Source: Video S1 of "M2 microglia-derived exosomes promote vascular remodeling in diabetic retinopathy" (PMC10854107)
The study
The authors collect exosomes (vesicles of about 30–150 nm) from the medium of cultured mouse microglia, either untreated (M0) or treated with IL-4 (M2), and test what they do to retinal blood vessel cells in culture and in mouse models of retinal vascular disease.

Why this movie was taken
It belongs to the culture experiments in which labelled exosomes are added to human primary endothelial cells (hRECs). Exosomes were stained with the red dye Dil, washed, and incubated with the cells at 37 °C. Single panel, fluorescence. On-screen labels name the nucleus (blue; the dye is not stated), the hREC and an exosome ("Exo"). A yellow arrow was added by the authors to point out exosomes. Not stated: M0 or M2 exosomes, glucose level, time interval, duration and scale. The methods describe confocal imaging of fixed cells after 24 h, so it is unclear how this sequence was acquired. About 17 of the 72 frames are distinct.

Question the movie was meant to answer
How do the Dil-labelled exosomes behave relative to the endothelial cell over the sequence?

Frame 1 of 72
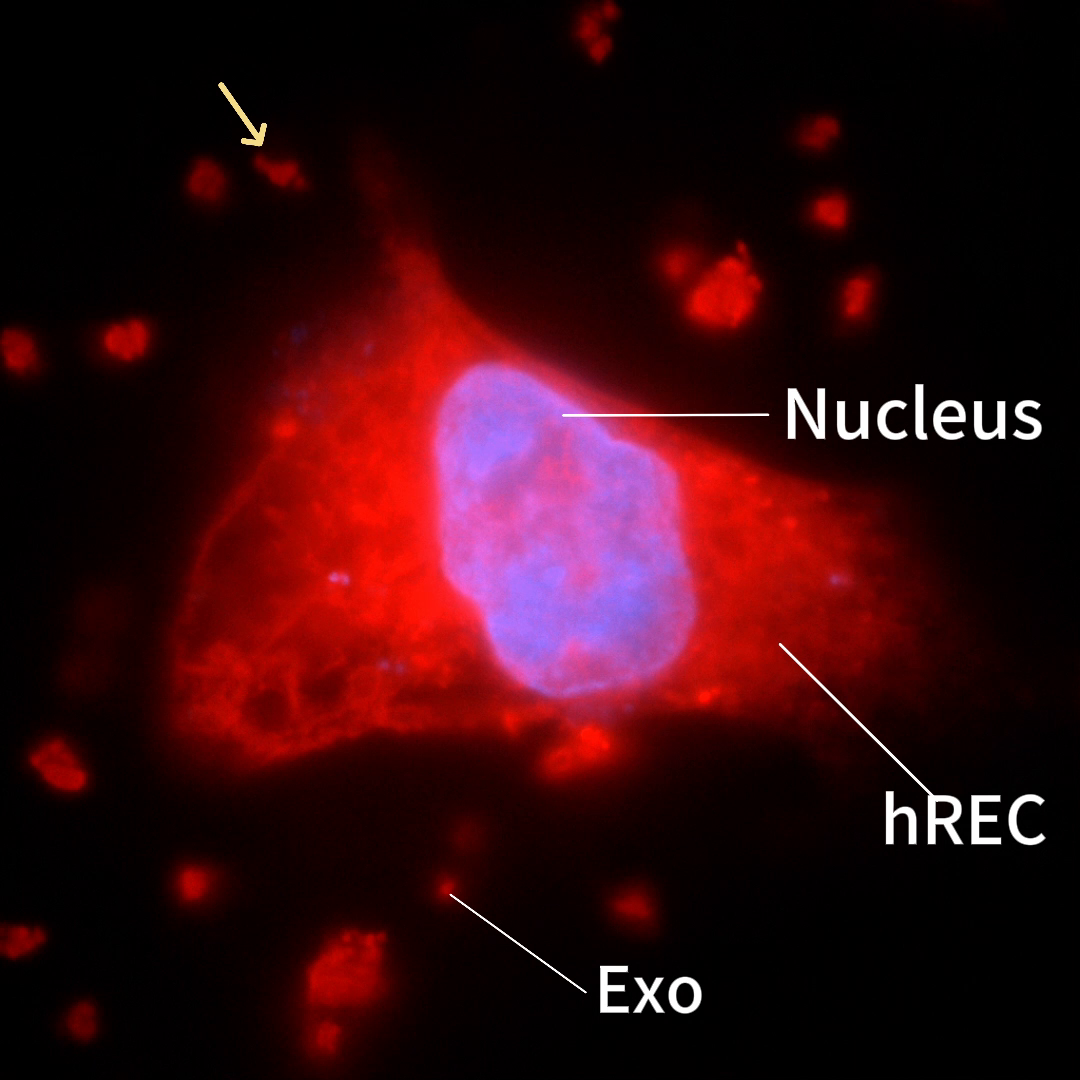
The system is a human retinal endothelial cell, the cell type lining retinal capillaries, meeting exosomes shed by mouse microglia. Microglia lie close to retinal vessels, and their exosomes can carry proteins and RNA to endothelium. In other cells, exosomes bind the surface and enter mostly by endocytosis, then travel through endosomes toward lysosomes, while some may fuse with a membrane and release cargo. The experiment asks whether and how these exosomes approach and enter this cell.

DiI sits in lipid membranes, so it reports labelled lipid rather than intact exosomes or their cargo. The cell is spread and tapers into a process, and DiI already fills its cytoplasm, brightest beside the nucleus, with puncta and a reticulated, vacuole-like region in one lobe. Lipid has therefore probably been taken up before this frame, although dye transfer or free DiI could also label internal membranes. The signal over the nucleus is probably cytoplasm above or below it, not exosomes within.

Many DiI bodies remain outside, including the arrowed one, and one cluster abuts the cell margin beside the nucleus. Judged against a typical nucleus, they are micrometre-sized, far larger than single exosomes, so they are probably aggregates or dye-lipid clumps. Contact alone does not show entry.

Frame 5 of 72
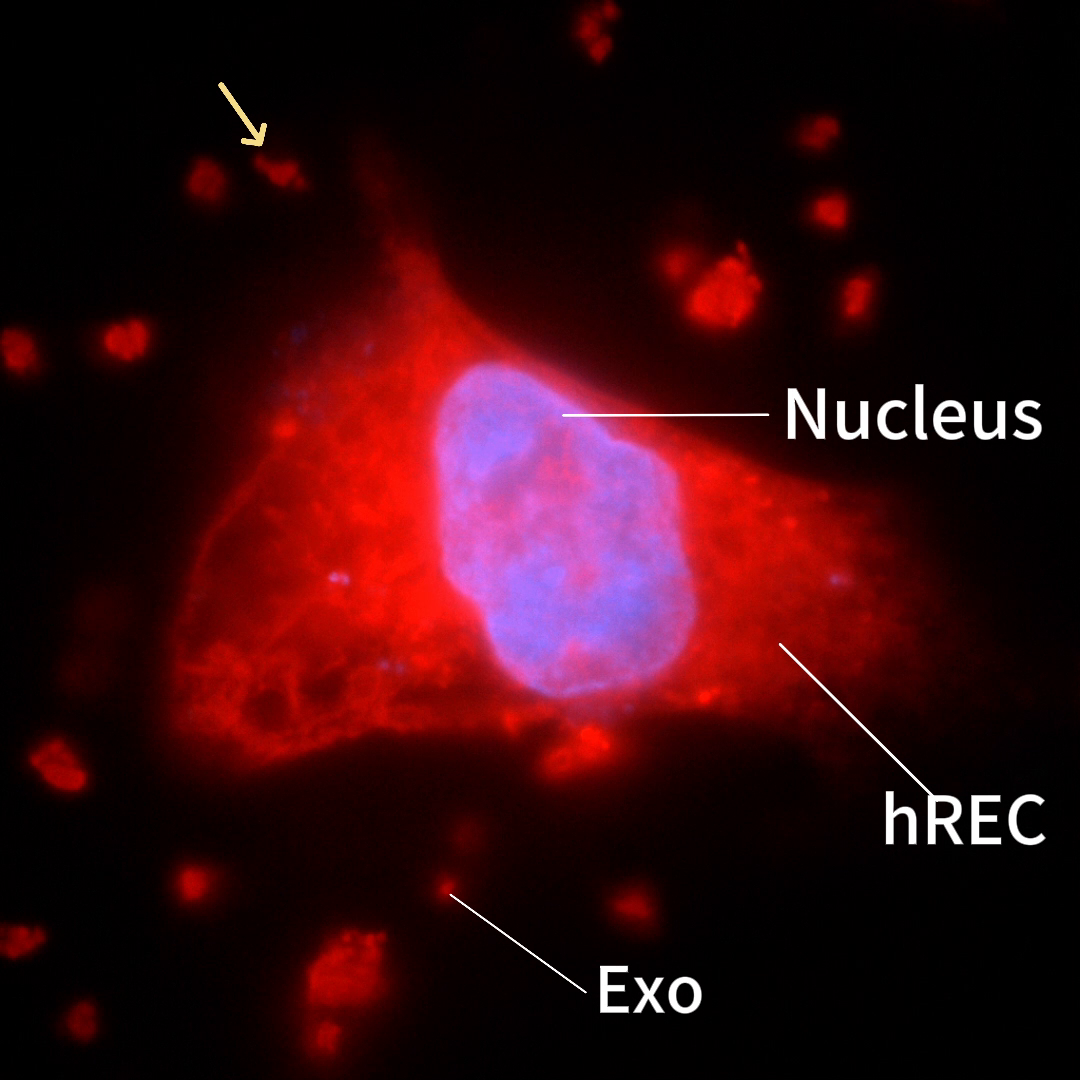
Neither the endothelial cell nor the DiI-labelled material changes over this stretch: the outside bodies, including the arrowed one, keep their places and shapes, the cluster at the margin beside the nucleus stays put, and the puncta and vacuole-like lobe inside the cell look the same. No approach, binding or entry can be reported yet.

This stillness says nothing about the biology, because the stretch repeats a single image, down to its camera noise, so no real time passes for the cell. It cannot show that the outside bodies are stuck to the cell or the dish, that the endosomes are at rest, or whether the cell is alive or fixed. A later, separately taken image is needed: freely suspended particles of this size should have jittered by Brownian motion, and endosomes in a living cell usually shift within seconds to minutes. The cytoplasmic DiI therefore still reflects labelling that preceded the sequence.

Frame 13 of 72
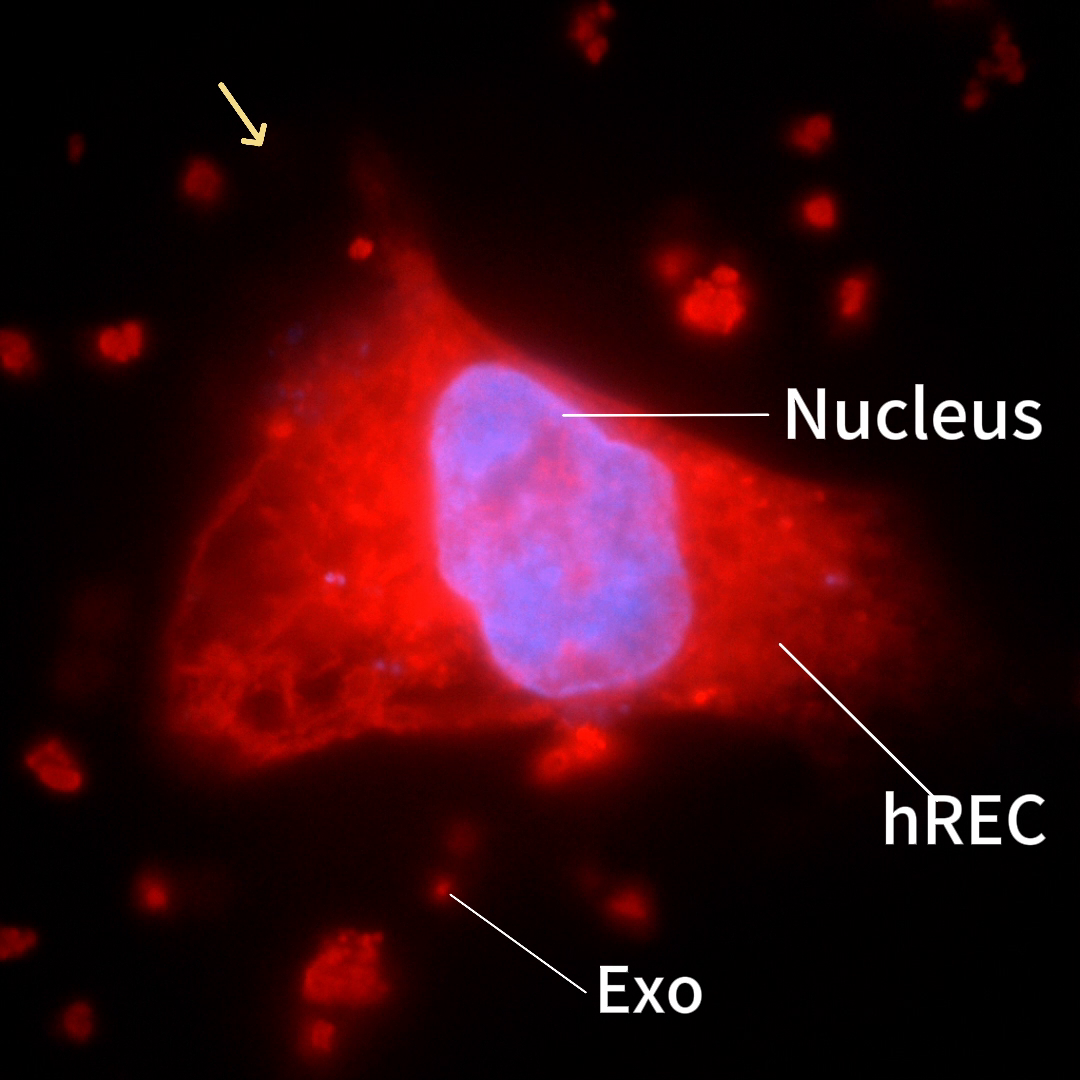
Some of the DiI-labelled material has moved around the endothelial cell, and one body now lies beside the base of its tapering process. The arrowed body has left its place, and a compact, rounder body sits near that margin, about a third of a nuclear length away. The two may be the same aggregate, tumbled or compacted, but the jump has no intermediate steps, so a different body could have settled there from the medium. A dim gap still separates it from the process, so contact is not resolved, and nothing shows entry.

Elsewhere one body has shifted sideways, a large aggregate has changed outline, and new clusters have appeared far from the cell. Such scattered changes fit diffusion, settling or flow better than attraction to the cell. Most other bodies drift slightly together with the cell, so they are probably stuck to the same substrate.

The cell changes at one point: a small DiI punctum at its margin, just beside the cluster next to the nucleus, has gone. It could have detached, left the focal plane or been taken in, and no new punctum shows where it went. The remaining perinuclear puncta and vacuole-like lobe keep their pattern almost exactly, so no endosomal traffic is visible; the cell may be fixed, or the interval short.

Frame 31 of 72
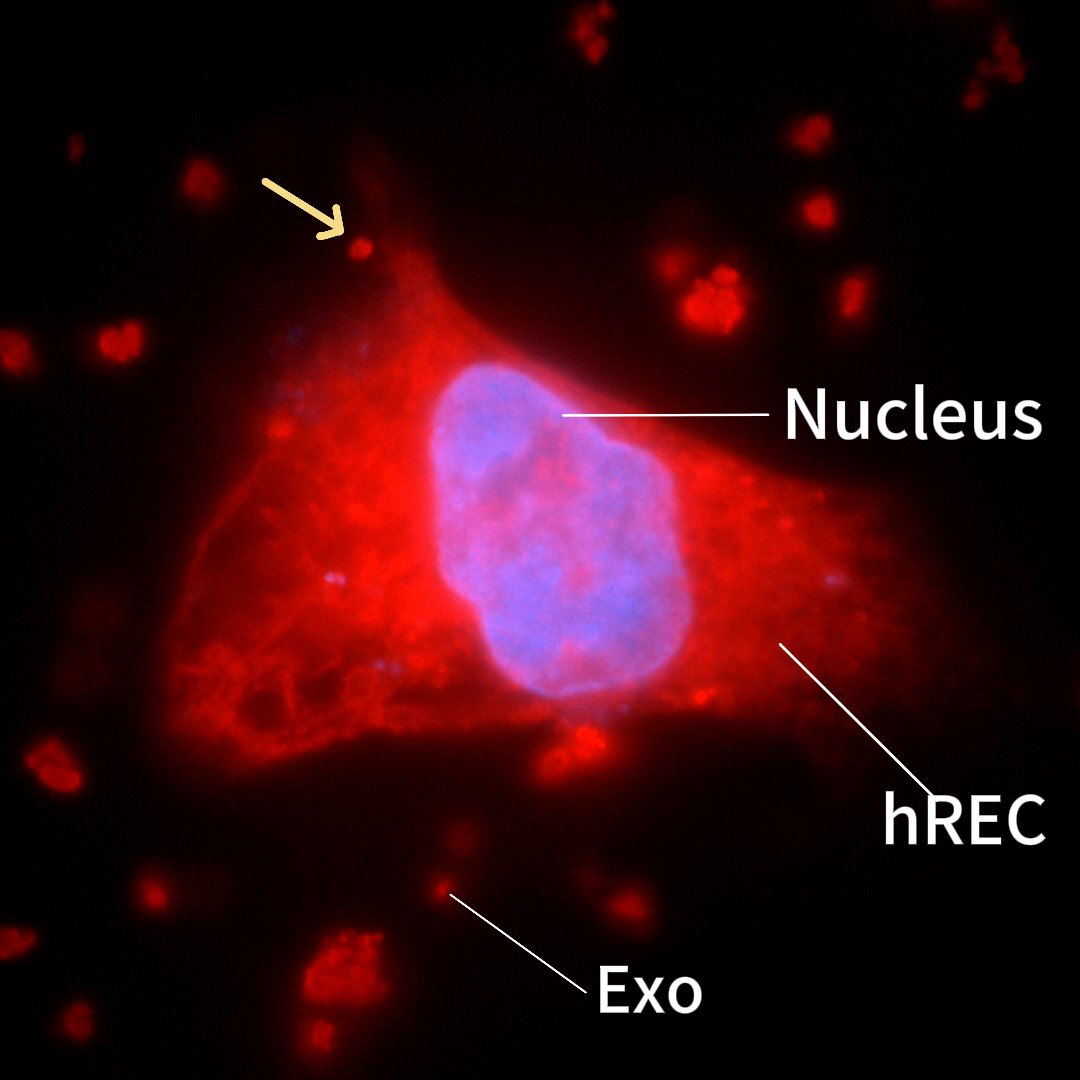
The endothelial cell and the DiI-labelled material do not change over this interval, which repeats one image, so no biological time passes. The compact body beside the base of the tapering process, the surrounding aggregates and the cell's own puncta and vacuole-like lobe therefore cannot be said to hold still. Only the authors' arrow changes: it now points to this body, so they evidently take it to be the one marked earlier. That is their tracking, and it does not remove the gap in the observed path.

The body's apparent stay at the margin is no evidence of tethering to the cell surface or the substrate. What the image does show is its relation to the cell: it is roughly a micrometre across, judged against a typical nucleus, and a dim gap separates it from the brighter cytoplasm of the process. The membrane shows no visible cup or protrusion around it, so a step of uptake or fusion of this aggregate remains unshown.

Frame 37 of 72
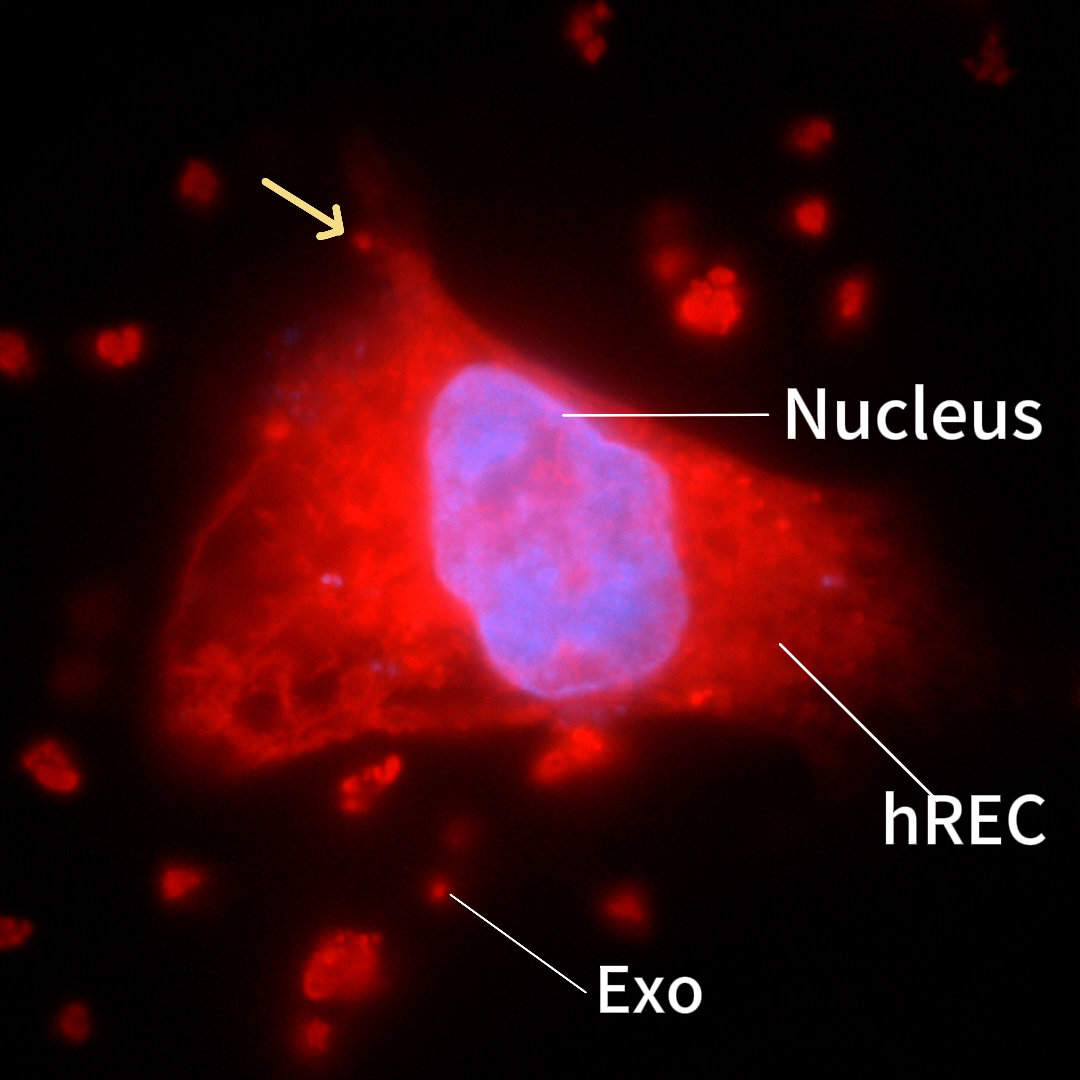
The DiI-labelled body beside the base of the endothelial cell's tapering process has become smaller and fainter in a single step, losing about a quarter of its displayed signal. It has shifted by about a third of its width, mainly along the process toward its tip, and faint DiI signal now fills the gap that separated it from the process. The adjoining strip at the process base has brightened by roughly a seventh, more than comparable stretches of the cell edge. The body may have touched the cell and passed some lipid to its membrane, or shed a small fragment there; a turn, a change in depth or a replacement body could also give this pattern. The cell and neighbouring bodies keep their brightness, so bleaching is an unlikely cause. Contact and lipid transfer are thus more plausible than before, but intact entry remains unshown.

Loose material is also moving elsewhere: a beaded cluster has appeared just outside the vacuole-like lobe, the body that moved sideways earlier has come most of the way back and changed outline, and a small distant one has vanished. Such to-and-fro movement, arrivals and losses favour drift or loose attachment over directed recruitment. The cell's shape and internal puncta are unchanged, so it shows no visible uptake response.

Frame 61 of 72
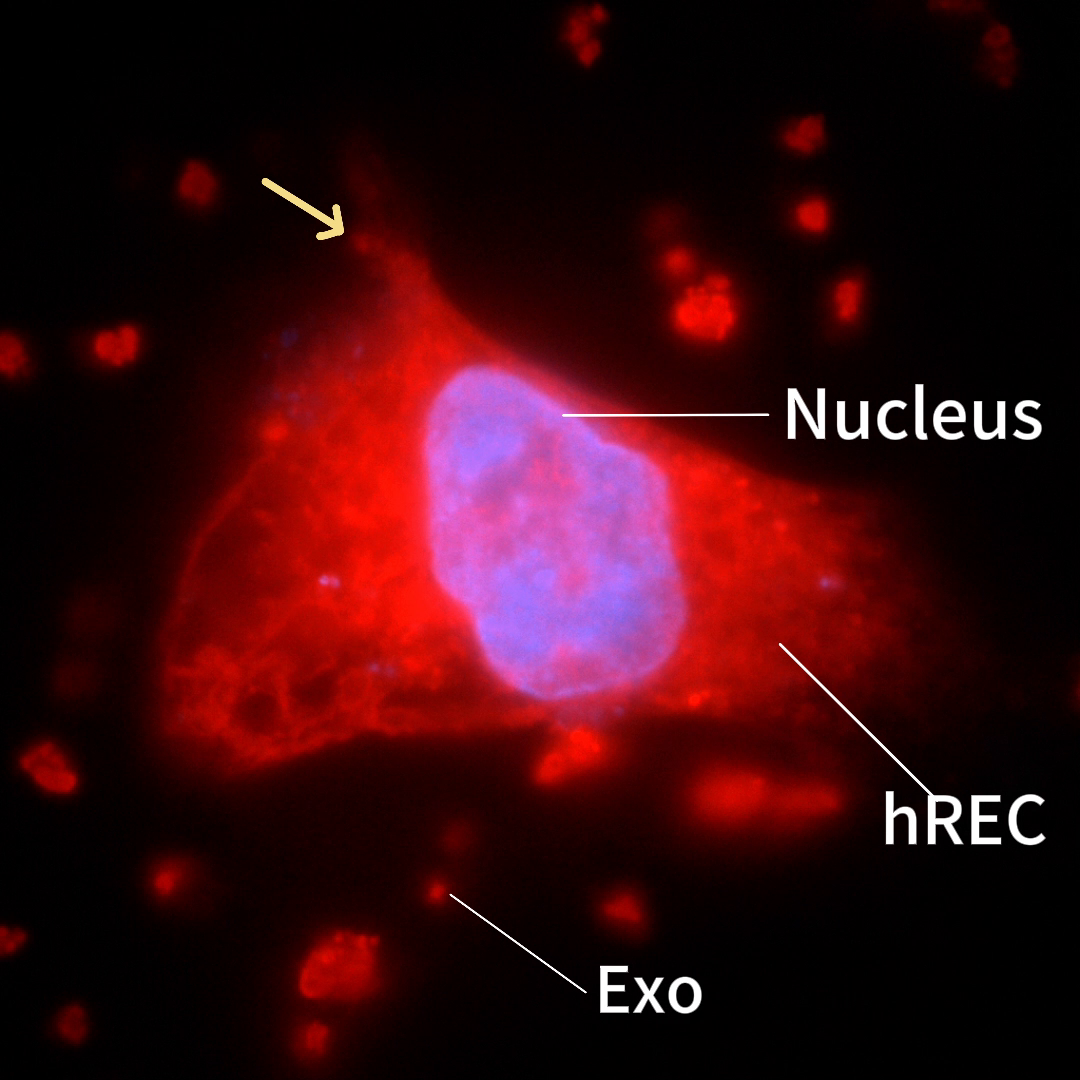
The DiI-labelled body at the base of the endothelial cell's tapering process is fainter and more diffuse, yet still recognisable as a small peak beside the faint signal that links it to the process edge. Its peak has dropped by about a quarter, but the signal summed over and around it by only about a sixth or less, so much of the change is blurring or spreading rather than loss. The authors would probably read this as uptake or membrane fusion, and lipid spreading into the membrane remains possible. However, the adjoining strip of the process brightens no more than other parts of the cell edge in this step, and no new punctum appears inside, although a small lipid load could be lost against the DiI already there. A shift in depth would look the same, and partial detachment remains possible.

Material away from the cell offers a useful comparison: the beaded cluster outside the vacuole-like lobe has gone, and a body farther out has blurred and dimmed slightly, neither with visible entry. Loss or blurring of signal therefore does not require the cell. A large, blurred pair has appeared beyond the opposite margin, probably floating above the focal plane or moving during exposure. The cell's outline and internal puncta remain in place, so active endosomal transport is still not visible.

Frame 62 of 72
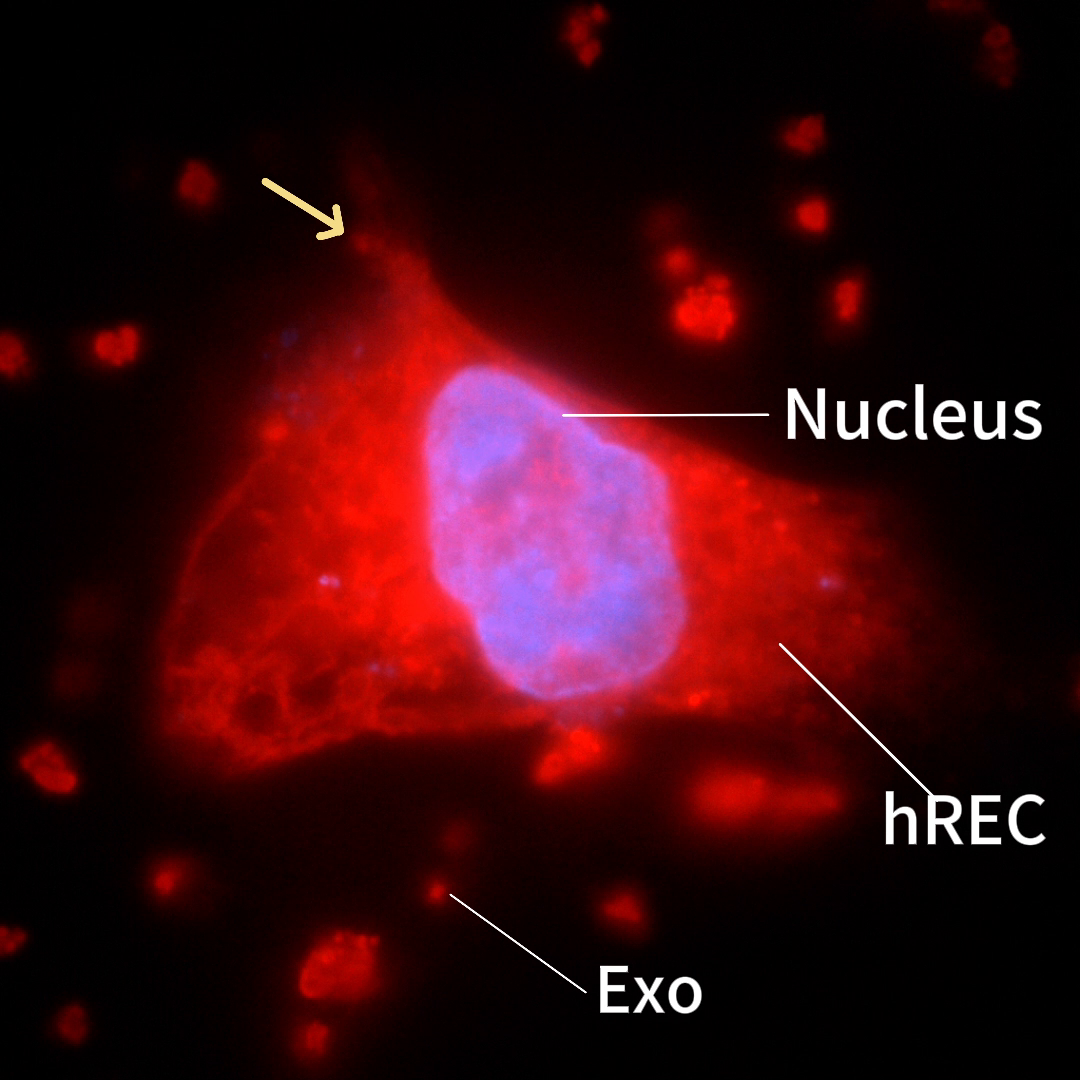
Neither the endothelial cell nor the DiI-labelled material changes over this step, because it repeats the same image. The faint peak at the base of the tapering process neither fades further nor spreads along the membrane, no new punctum appears in the cytoplasm beside it, and the cluster at the margin next to the nucleus remains outside the cell's edge, but none of this reports what happened next.

Even the blurred pair beyond the opposite margin, which should drift or jitter if it floats free in the medium, keeps its exact place and shape, as expected when no real time passes. The stillness therefore cannot separate uptake or fusion from detachment or a change in depth, nor can it show that the remaining DiI beside the process is stably bound. The fate of the arrowed material stays open.

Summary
Microglial exosomes can be taken up by endothelial cells in culture (PMC10334831). In brain endothelium exosome entry is mainly dynamin-dependent endocytosis (PMC7891616), and in HeLa cells release of vesicle cargo needs endosomal acidification, which suggests fusion inside endosomes (PMC7994380). Here DiI reports labelled lipid, not intact vesicles or cargo. The movie consists of only four separate images, held over frames 1–12, 13–36, 37–60 and 61–70, at unknown intervals; stillness within a hold carries no information.

In the first image DiI already fills the endothelial cell's cytoplasm, so most labelling preceded the movie. The micrometre-sized bodies outside are probably aggregates or dye particles. In the second, the arrowed body has left its place, a compact body lies beside the tapering process with a dim gap between them, and a small punctum at the cell margin beside the nucleus has gone. In the third, that body is smaller and about a quarter dimmer, has shifted along the process, and faint DiI fills the gap. In the fourth it is fainter and more diffuse but still recognisable. Bodies far from the cell also arrive, move to and fro, change shape or vanish. Apart from a slight drift shared by the cell and most bodies, the cell's outline, perinuclear puncta and vacuole-like lobe keep their pattern almost exactly across all four images, so no endosomal transport is visible; the cell may be fixed, or the intervals short.

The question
The movie answers partly. DiI-labelled material changes position around the endothelial cell, and one body appears beside its process, then dims and spreads at the edge. Frames 1 and 13 show the change of position with no intermediate path, so that it is one body rests on the authors' arrow. Frames 31 and 37 show the body dimming while the gap and the adjoining strip of the process brighten locally, which fits contact with some lipid transfer, but also a shed fragment or a change in depth. Frame 61 shows further blurring, without more local brightening than elsewhere on the cell edge. No new internal punctum appears, and distant bodies vanish or blur too. Directed recruitment, entry of the vesicles and cargo delivery are not shown.

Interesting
1. Small spots in the nuclear-dye channel lie over the cytoplasm, outside the nucleus, and keep their pattern throughout. They do not consistently coincide with the brightest DiI puncta. They could be mitochondrial DNA, autofluorescent lysosomes, or DNA carried in with the vesicles. Their presence is clear; their identity is not. Unexposed cells, unstained controls, DNase-treated exosomes and mitochondrial and LAMP1 markers would separate these.

2. One lobe holds dark compartments outlined by DiI, unchanged across the four images. They could be macropinosomes or swollen endosomes, implying bulk uptake of aggregates, or stress vacuoles. Macropinocytosis contributes to vesicle entry in glia (PMC10313565), but blocking it did not reduce exosome uptake in brain endothelium (PMC7891616). I am moderately sure they are compartments rather than gaps in a thin cell edge. Fluid-phase dextran, EEA1 and LAMP1 staining, macropinocytosis inhibitors and vesicle-free DiI controls would test this.

3. A cluster beside the nucleus stays at the cell margin in all four images, while a punctum next to it disappears after the first. Most isolated bodies away from the cell stay put as well, so substrate sticking is enough to explain the cluster. Tethering to heparan sulfate, a receptor for exosomes on brain endothelium (PMC7891616), or to integrins is a guess. Cell-free dishes, washing, heparinase or integrin blocking, and three-dimensional live imaging with a membrane marker would test it.

